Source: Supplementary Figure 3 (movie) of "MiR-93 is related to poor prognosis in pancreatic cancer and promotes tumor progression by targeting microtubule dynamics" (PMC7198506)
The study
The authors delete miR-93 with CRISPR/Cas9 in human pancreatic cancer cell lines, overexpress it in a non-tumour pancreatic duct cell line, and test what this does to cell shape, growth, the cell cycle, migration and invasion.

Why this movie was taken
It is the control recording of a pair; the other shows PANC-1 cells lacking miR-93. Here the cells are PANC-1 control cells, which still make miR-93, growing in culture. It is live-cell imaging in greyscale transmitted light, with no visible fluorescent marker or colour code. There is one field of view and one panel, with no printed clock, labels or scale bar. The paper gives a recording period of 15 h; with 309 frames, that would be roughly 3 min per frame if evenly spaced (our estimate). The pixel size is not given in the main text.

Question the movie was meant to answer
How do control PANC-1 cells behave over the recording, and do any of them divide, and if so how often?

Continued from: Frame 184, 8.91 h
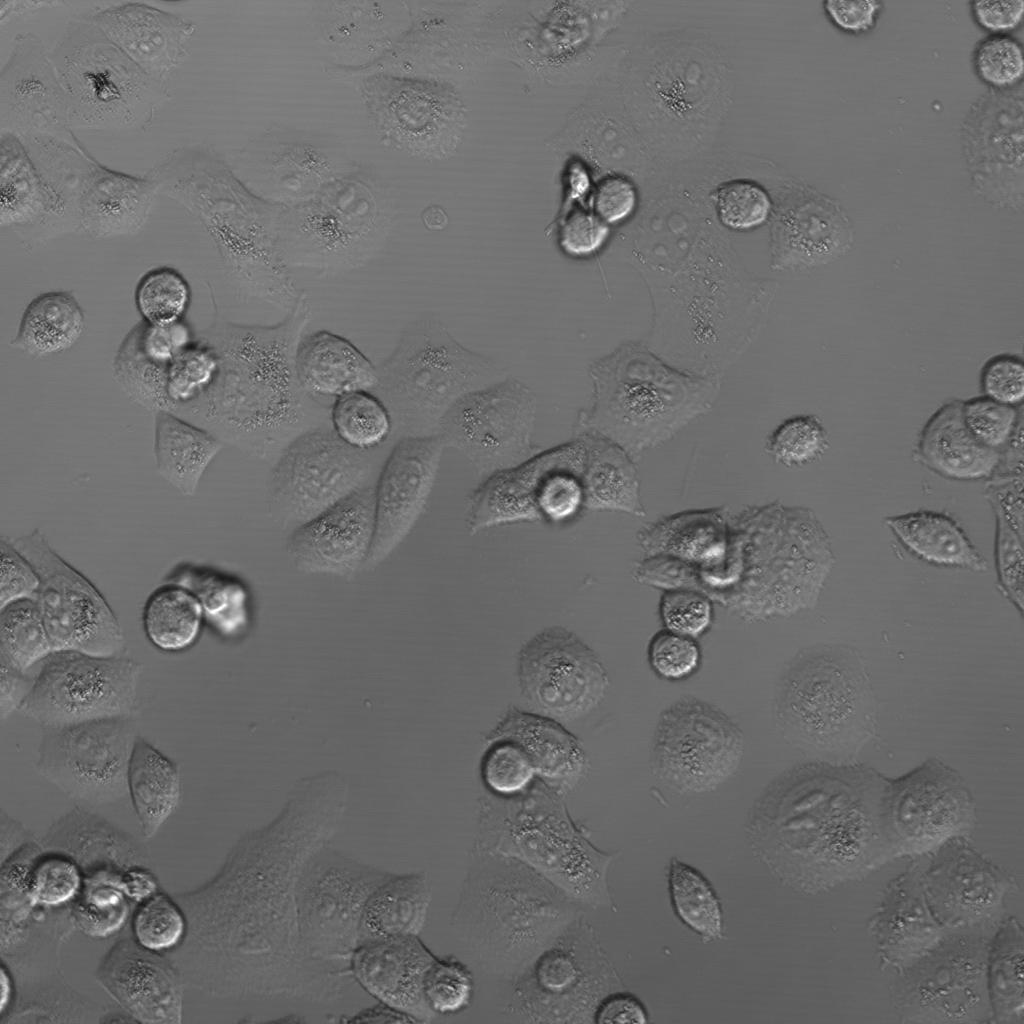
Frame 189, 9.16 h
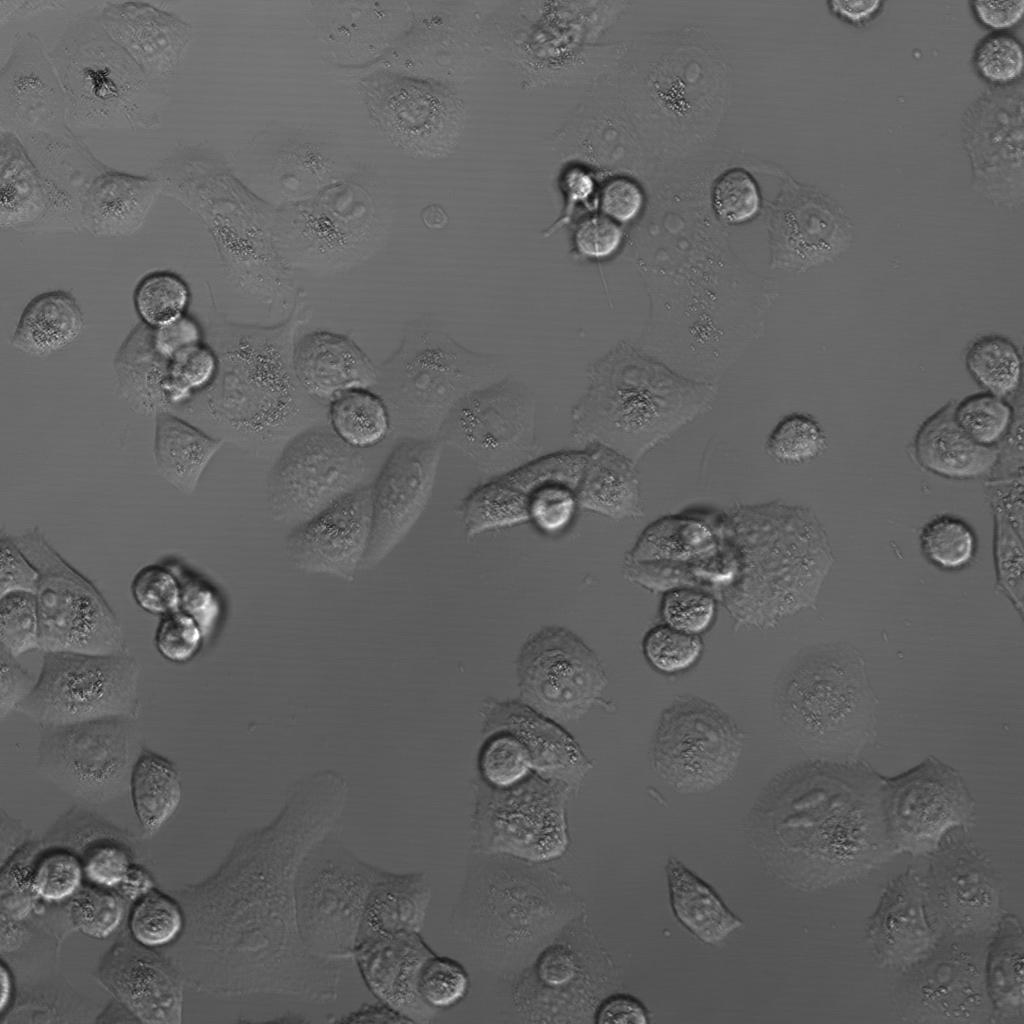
The round cell stuck to the bright, out-of-focus clump, in the open space beside the left-hand island, divides. This is the clearest cytokinesis so far. It lengthens at 8.96 h, gains a waist by 9.01 h, is a dumbbell at 9.06 h and forms two similar round bodies by 9.16 h. Furrowing in about 12 minutes fits spindle elongation followed by closure of an actomyosin ring. A thin bridge could still join the daughters, and neither has respread.

Near the right edge, a lone spindle cell rounds within about six minutes. It is oval with a knobbly margin at 8.96 h, as if its adhesions are peeling off, and spherical from 9.01 h. It is a mitotic candidate, although a spindle cell has rounded and reversed before.

In the upper-left island, the knobbly lobe becomes mostly smooth, so blebbing is probably subsiding and two viable daughters look more likely. Below the centre, a broad spread cell pulls in its lower and outer edges, probably by contraction rather than mitotic rounding, since it stays angular.

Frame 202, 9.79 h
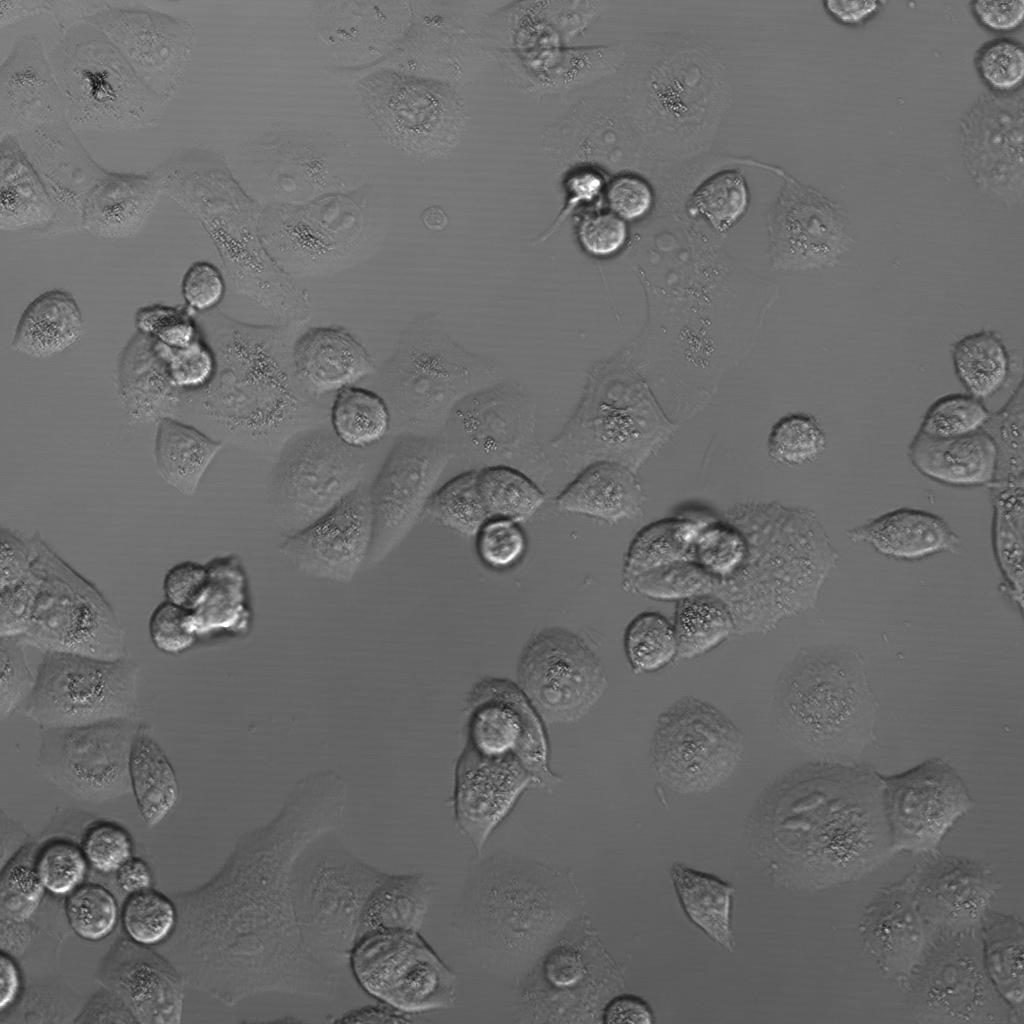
The right-edge cell that rounded at 9.01 h reverses without dividing, so I was wrong to favour mitosis. It is still spherical at 9.35 h and a two-pointed spindle by 9.45 h, probably because it regrips the dish.

A possible division begins at the top of the upper-left island. Its sphere distorts between 9.35 and 9.45 h, and by 9.69 h a smaller sphere sits beyond an irregular body, joined by a narrow neck. The smaller sphere has roughly half the original's estimated volume, which fits furrowing, but blebbing or sliding of overlapping cells remains possible.

The newborn daughters on the clump become knobbly around 9.25 to 9.35 h, then smooth by 9.59 h. Both persist, supporting that division; postmitotic blebbing probably subsided. The clump itself pushes out corners, so it contains at least some living material.

One former teardrop daughter finally flattens against the broad cell and the other gains small corners, over four hours after splitting. Below the centre, a spread cell draws its body into a tail while its neighbour curves around the round cell; overlap and entosis remain indistinguishable.

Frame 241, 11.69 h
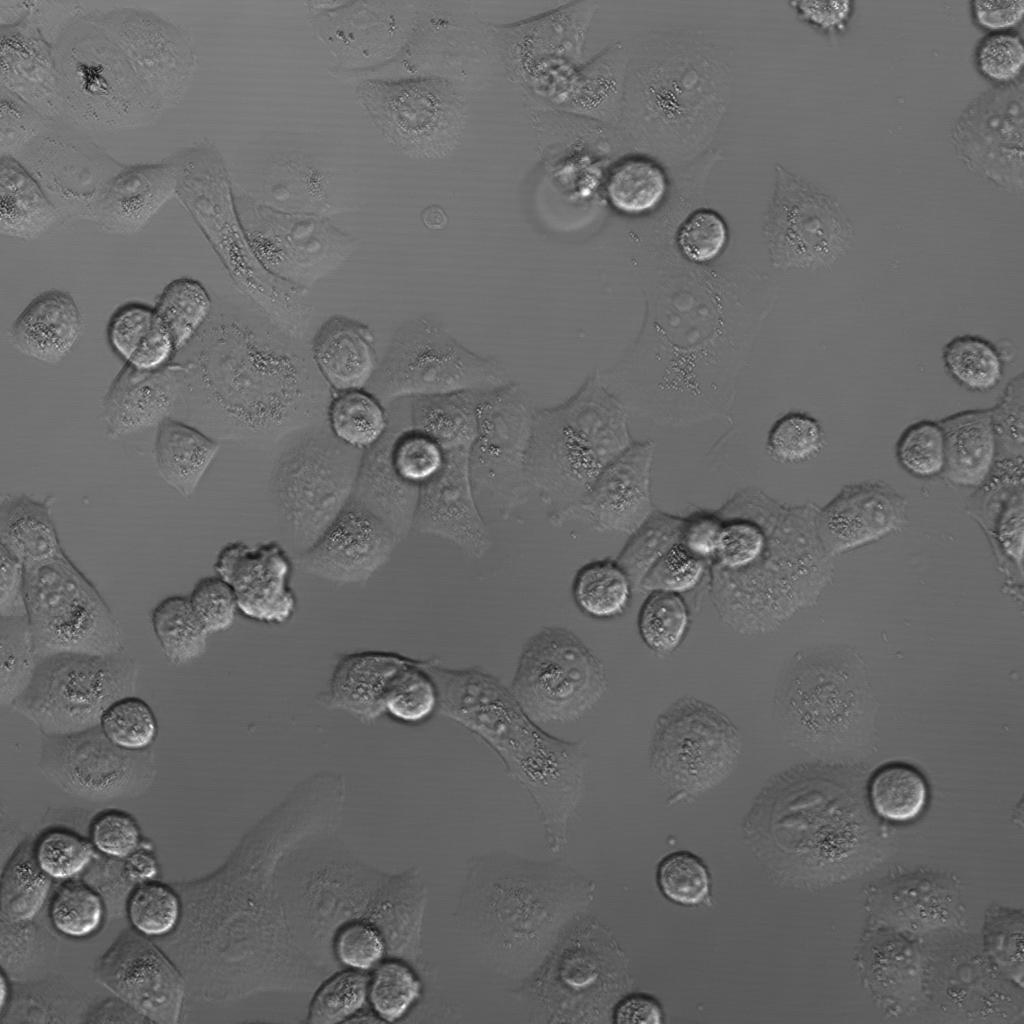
Divisions in this culture can come undone. The two upper spheres, which appeared near 7.8 h, press together from 10.23 h, form one two-lobed body by 10.42 h and are a single larger sphere by 10.71 h, roughly their combined volume. The furrow probably regressed, leaving a binucleate cell, although cell fusion is possible. In fibroblasts, integrin adhesion is normally needed to cut the last bridge, and failure can leave binucleate cells (PMC6702736); these spheres never respread, so weak grip may be the cause. The upper-left lobes likewise gather into one large sphere between about 10.1 and 10.67 h. A dark line later seen across it runs on beyond it as the edge of the spread cell beneath, so it is not a new furrow. The shrivelled body swells a clear balloon from 10.67 h, as expected when a dying cell's membrane fails.

Another division occurs at the lower edge. A large oval cell rounds by about 10.42 h and furrows between 10.96 and 11.15 h into two spheres; both persist. On the clump, the outer daughter flattens, further supporting that division.

New mitotic candidates are the left-island spindle cell, which shortens into a sphere over about 1.5 h, and the broad cell's angular neighbour, which rounds around 11.2 h.

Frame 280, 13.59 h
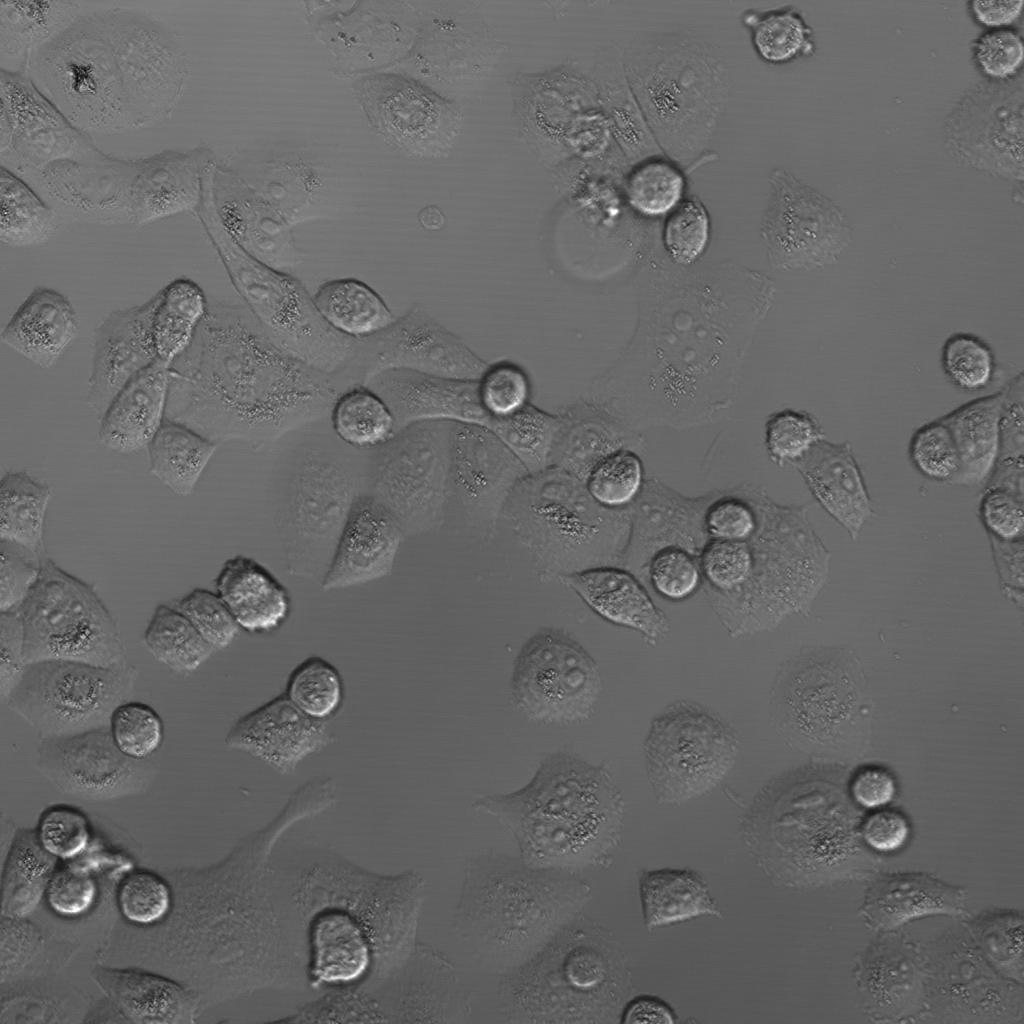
The large sphere beside the broad, flat cell near the lower right completes the clearest division here. Still spherical at 11.98 h, it lengthens by 12.22 h, is a dumbbell at 12.32 h and two similar spheres by 12.66 h, which fits a closing contractile ring. Both daughters persist for nearly an hour without respreading. The clump's daughters make that earlier division secure: the inner one flattens against its sister by about 13.0 h, and the two share a straight border.

Other divisions look reversed. The single sphere formed by the upper-left lobes respreads between about 11.9 and 12.3 h as one broad cell with two separate clusters of granules and no clear border between them, probably a binucleate cell. The lower-edge spheres press together with a visible border until about 13.0 h, then read as one notched body, through furrow regression or overlap.

In the small central island, a spread cell thins its tail, releases it by 12.95 h and stretches along the island's upper margin, probably by contraction and repolarisation. The round cell travels across several neighbours, so it is riding on top, not enclosed.

Two isolated spheres regain grip: one beside the right-hand island becomes a spindle, and one lower down becomes four-cornered. Conversely, a compact cell in that island rounds by 13.59 h, only a mitotic candidate.

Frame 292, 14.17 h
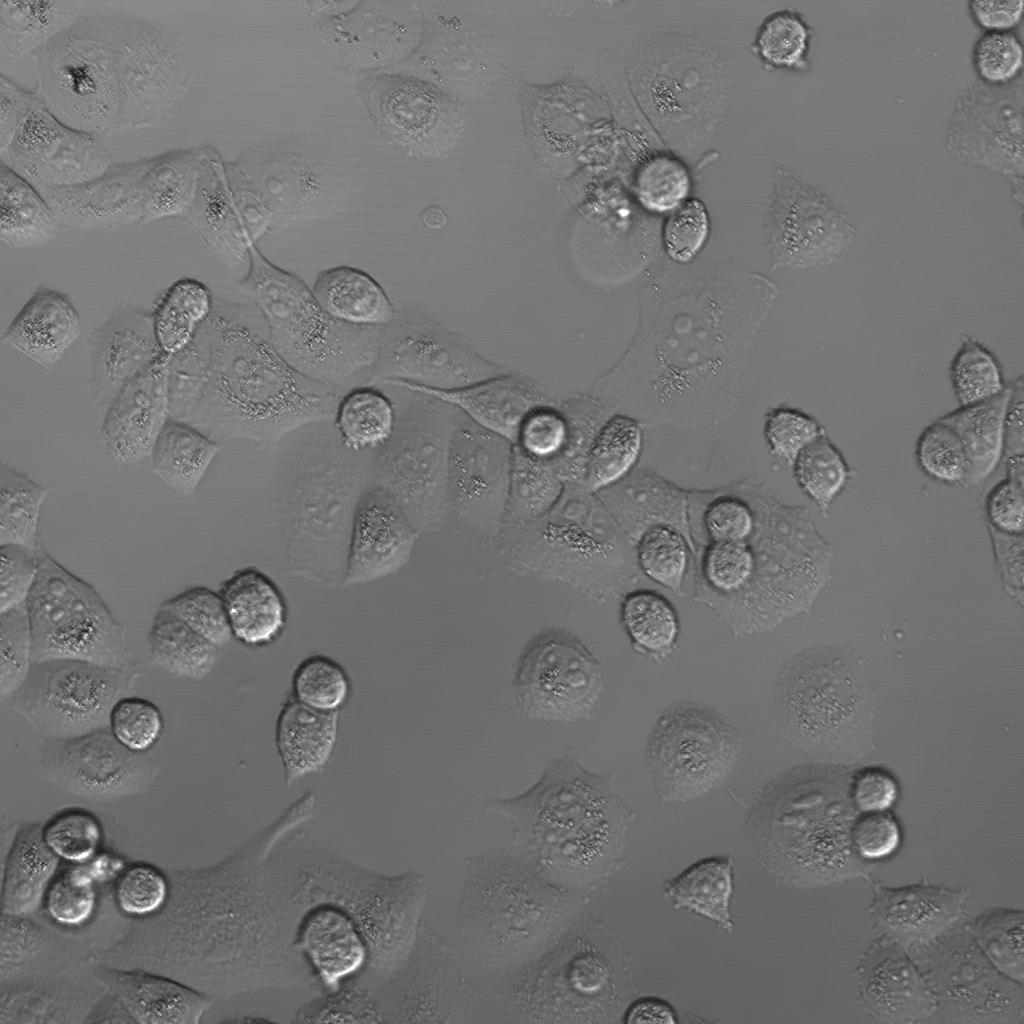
No cell divides in this half hour; the cells mainly trade grip on the dish for rounding and back. In the right-hand island, the compact cell I called a mitotic candidate becomes oval and pointed, so it reverses without splitting. The spindle cell beside it does the opposite: still two-pointed at 13.88 h, it is nearly round by 13.98 h, with small knobs or retraction fibres left at its rim. It had respread only recently, so weak adhesion explains this better than mitosis. The lower four-cornered cell likewise compacts around 13.8 h, then respreads as a triangle by 14.07 h.

The lower-edge daughters continue to merge. The notch between them is gone by about 13.9 h, and they now share one outline with a single drawn-out corner. Overlap becomes less likely, and furrow regression or fusion more so.

In the small central island, the stretched cell moves its body forward while its rear thins to a tail, probably as rear actomyosin pulls against lingering adhesions. The round cell advances with it, as a passenger would.

The daughters near the broad lower-right cell persist, round and touching, which further supports that division.

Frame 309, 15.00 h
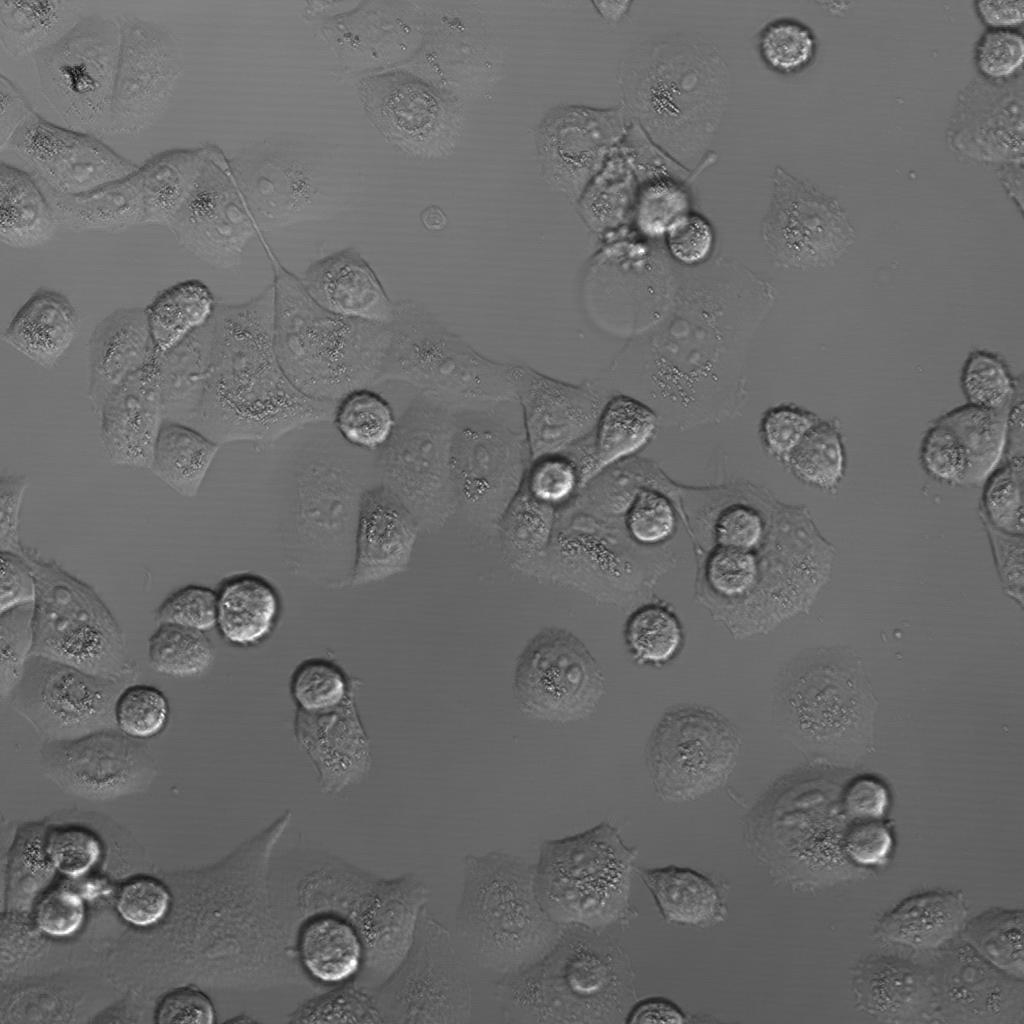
The migrating cell of the small central island completes its step: its long rear tail releases and retracts between 14.17 and 14.32 h, and by 14.46 h the cell is respreading as a triangle. Rear actomyosin probably overcame the last adhesions, freeing the body to build new contacts. Its round passenger moves downward and stays spherical.

The lower-edge pair finishes merging. Its protruding corner is gone by about 14.3 h, and it becomes one smooth sphere in which only a faint seam lingers, so this is probably a binucleate cell after furrow regression, not a new cell entering mitosis. The rough clump beside the left-hand daughters also smooths into one large sphere by about 14.7 h, so living material remains in it; whether it is preparing to divide is unknown.

To the migrating cell's lower right, the oval cell beside the broad cell carrying two spheres stretches to a point, then rounds between 14.61 and 14.71 h, only a mitotic candidate, since the lower triangular cell rounds by 14.46 h but is pointed again by 14.71 h.

No cell divides. The newest lower-right daughters persist, still round, over two hours after splitting. Overall ten cells furrowed: four pairs last, four appear to rejoin, and two cannot be followed.

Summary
PANC-1 control cells continually balance grip on the dish against contraction. Adhesions and actin-driven protrusions spread them, and actomyosin probably retracts tails and rounds them. Many keep epithelial-like contacts, so islands reshape while some cells cross open space.

Early on (0–3 h), edges remodel and cells round without a visible split. From 3.8 h, ten cells furrow. Four pairs last: the former teardrop cell (5.45–5.60 h), the granular middle cell of the right-hand island (8.72–8.86 h), a cell on the left-hand clump (8.96–9.16 h) and the broad lower-right cell's neighbour (12.22–12.66 h). Furrowing took minutes, probably by an actomyosin ring, usually after about one to two hours of rounding. Regaining grip was slow; several daughters were still round hours later.

Four other splits appear to reverse, and many rounded cells respread undivided. In the upper group one cell fragmented at about 7.4–7.5 h, probably by apoptosis, and its remains later swelled a clear balloon. By 14.17–14.46 h one migrating cell had released its tail and respread. The field was still sub-confluent at 15.00 h.

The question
Control PANC-1 cells spread, contract, migrate, touch and detach, and some divide. I count ten furrowing cells in 15 h, of which four clearly give lasting daughters, four appear to rejoin and two (a right-hand island cell at 5.31–5.45 h and one at the top of the upper-left island at 9.45–9.69 h) cannot be followed. With roughly 90 cells in view by eye, some cut by the field edge, about 11% attempt division and 4–5% demonstrably complete it, below the quarter I expected.

The movie answers clearly that division occurs, but only partly how often, because overlaps and the field edge hide events. The best evidence is 8.96–9.16 h, whose daughters flatten side by side, and 12.22–12.66 h, whose daughters persist to 15.00 h. It cannot show miR-93's effect without its partner movie.

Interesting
Cytokinesis often seems to fail late. Paired daughters became one body by 5.11 h in the right-hand island, by 10.71 h in the upper group, by 10.67 h in the upper-left island and by 14.4 h at the lower edge. In fibroblasts, integrin adhesion is normally needed for the final cut, and furrow regression leaves binucleate cells (PMC6702736), so the poor grip of these rounded daughters may be the cause. Fusion or overlap could look similar; confidence is moderate. Labelled histone and membrane, followed in three dimensions on a stronger matrix coating, would decide.

Rounding often reverses without division, as at 1.66–2.58 h and 9.01–9.45 h, and the teardrop cell was loosely rounded for hours before it became a smooth sphere near 4.7 h and split. Weak adhesion probably explains many cases, so rounding overcounts mitosis. I am confident of the reversals, less so of the cause. Phospho-histone H3 staining and a cell-cycle reporter would test it; lower light exposure would test for phototoxicity.

Round cells ride on neighbours, notably the small central island's passenger, carried across several cells by 13.59 h. Its free movement argues against completed entosis, with moderate confidence. This may be weak cell-cell adhesion without spreading. Confocal sections with membrane and viability markers would distinguish attachment, engulfment and death.

